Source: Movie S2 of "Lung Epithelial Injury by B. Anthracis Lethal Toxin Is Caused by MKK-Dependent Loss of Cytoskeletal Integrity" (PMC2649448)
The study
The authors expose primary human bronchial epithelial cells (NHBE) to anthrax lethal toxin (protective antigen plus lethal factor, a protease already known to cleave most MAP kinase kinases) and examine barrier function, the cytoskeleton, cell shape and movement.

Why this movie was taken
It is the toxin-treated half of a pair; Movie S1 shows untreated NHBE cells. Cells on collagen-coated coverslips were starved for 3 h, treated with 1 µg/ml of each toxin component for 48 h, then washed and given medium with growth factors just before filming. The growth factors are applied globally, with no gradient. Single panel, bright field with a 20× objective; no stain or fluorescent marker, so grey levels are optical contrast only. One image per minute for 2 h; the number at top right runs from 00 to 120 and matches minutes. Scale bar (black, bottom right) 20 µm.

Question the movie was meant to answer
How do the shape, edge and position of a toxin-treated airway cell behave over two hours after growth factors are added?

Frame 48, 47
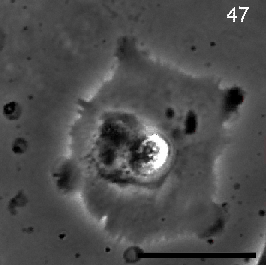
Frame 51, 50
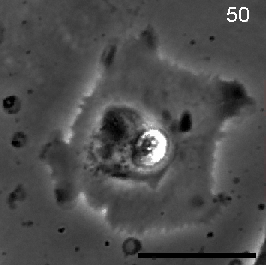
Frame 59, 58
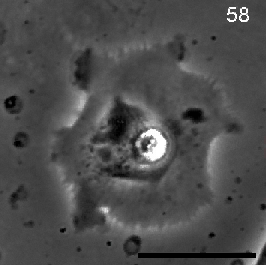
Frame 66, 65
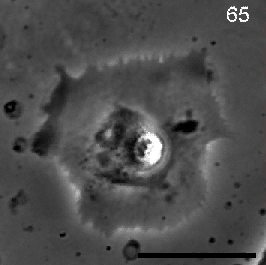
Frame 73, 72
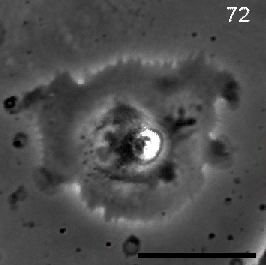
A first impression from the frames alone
Dense dorsal bodies recur on one side of the cell with a similar life cycle: condense, then branch or break into parallel bars, move inward, fade. Seen: at least four successive dense bodies form in the right half (about clock 44-51, 54-83, 82-105, 107-120). The second goes from oval (58-61) to branched (65-72) to comb-like parallel bars (75-82). The third goes from blob (85-90) to angular band (91-92), back to oval (96-98), then bars (99-102). The left half makes nothing comparable, although its edge ruffles just as strongly. Established: growth factors can induce dorsal ruffles and macropinocytosis. Inference: the repeated order suggests one structure with a defined maturation, such as a dorsal fold that buckles under inward flow or a compartment that tubulates. The restriction to one side suggests a hidden internal asymmetry. The fourth body fades without bars, so the sequence is not invariant.

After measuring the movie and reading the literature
Dark surface folds recur inside a toxin-treated cell
In one toxin-treated airway cell, dense dark folds or lumps repeatedly form away from the edge and drift inward, but they follow no fixed sequence of shapes, and early in the movie they also form on other sides of the cell.

Two parts of the claim fail by count. Parallel bars occur in 2 of the 4 named bodies, or 2 of 5 with one the reader missed. The left-right rule is not supported by an automatic track test: 7 of 14 large late tracks and 2 of 6 early ones lie in the right half. A late bias appears only among the darkest (7 of 9), with a cut chosen afterwards, and one of those 7 is a marginal ruffle while two are the same body.

The bodies themselves are real. In this one cell, 4 of 4 named dark patches form clear of the margin after about frame 42, drift inward at 1.9-2.2 px/min and fade or merge near the thick body. Frames were registered on fixed debris and none are duplicated. Body 1 shrinks as an oval. Body 2 coalesces from fragments, branches and ends as bars. Body 3 passes through spot, chevron, oval and bars. Body 4 only fades. In the opening minutes streaks fuse into a solid arc, the opposite order, and patches lie above, below and left of the body; the paper's Figure 4A appears to show that stage. Origins of the late four span about 80 px, so they share no single site.

The likeliest identity is ordinary: dorsal ruffles or folded ruffle membrane in a cell that ruffles without polarizing. This is inference. No label, depth or fluid tracer exists here. Indirect support comes from S4 and S5, where marginal ruffles compact into rimmed ovals, in S4 beside parallel bars. Against it, the patches are solid rather than ring-shaped, leave no lucent vacuole, and the paper's blot shows no obvious Rac1 increase, though Cdc42 rises. Cytoplasm squeezed between stress fibres is the main rival; bar axes were only sometimes radial, and the flow measurement was inconclusive.

The interior series repeats in 0 of 5 other movies opened, each viewed as sampled frames of one main cell. Untreated S1 and S3 show no visible bodies, but a darkness cut-off also flagged 26 of 57 S1 frames, so treated and untreated were not separated cleanly by measurement. A toxin effect is untested.

The source reports profound ruffling and pictures, without discussing, the early patches. Nearest known work is PMC4289068, where phase-dark dorsal ruffles recur at one position in fibroblasts. What remains new is small: irregular patches, some breaking into bars, in one toxin-treated airway cell.

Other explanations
1. Thickened cytoplasm or organelles squeezed between stress fibres (Figure 3A): about 20%. For: early streaks round the body, late bars, no lucent vacuole. Against: bar axes match the radial direction only sometimes (frame 79: 50 against 47 degrees, but 3 against 40 for its neighbour); marginal ruffles look the same.
2. A macropinosome or other fluid compartment that tubulates: about 8%. For: the S4 and S5 ovals gain a rim and paler interior. Against: fluid compartments are usually phase-lucent (general knowledge); the S2 bodies stay dark until they fade.
3. Folds on the underside, passing mitochondria or debris: about 7%. Against debris: bodies grow, split and fuse in place. Underside folds cannot be excluded.
4. Pure imaging artefact: under 1%; no duplicates, drift removed, local shape changes.
On sidedness: real hidden asymmetry versus chance or the position of the thick body. Sector widths did not show a consistently wider right lamella, so the geometric account is not supported by measurement either.

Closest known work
Nearest, opened: PMC4289068, circular dorsal ruffles on fibroblasts. Same: phase-dark, actin-rich, avoid the nucleus, reappear at one position in small regions, close inward. Differs: typical 5-6 min cycles, rings and waves, no toxin, no bars. Left as new: only the occurrence of irregular solid patches, some breaking into bars (2 of 5), in 1 toxin-treated airway epithelial cell.
PMC5902610, opened: RAB35-induced dorsal ruffles recur at the same location about every 20 min; fluid-filled vesicles follow closure. Differs: mouse fibroblasts, no toxin.
PMC8355319, opened by keyword (only references returned; abstract): ruffle collisions form macropinosomes.
PMC8203412, not opened (abstract): premacropinosomes become tubules moving centripetally in macrophages; a lead only.
PMC2649448, the source, read by keyword: profound ruffling, no interior bodies described.
Toxin searches returned no title or opening describing dorsal ruffles or macropinocytosis after lethal toxin.

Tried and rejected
Sector pixel counts at two thresholds: contaminated by marginal ruffles and organelles. Track-based left-right test: no bias overall, 15 of 33 on the right; it includes shallow lamella shading and organelles, so it is imperfect, but it went against the claim. Lamella width as the cause of bias: not consistently larger on the right. Texture-flow comparison: 0.3-1.3 against about 2 px/min, no positive control, inconclusive. Darkness as a treated/untreated test: the 0.5 cut-off flagged 63 of 63 S2 late frames but also 26 of 57 S1, 3 of 45 S3 and 11 of 81 S4 frames, so it does not discriminate cleanly; medians were 1.54, 0.47, 0.32 and 0.42. Bar orientation against the radial direction: mixed.

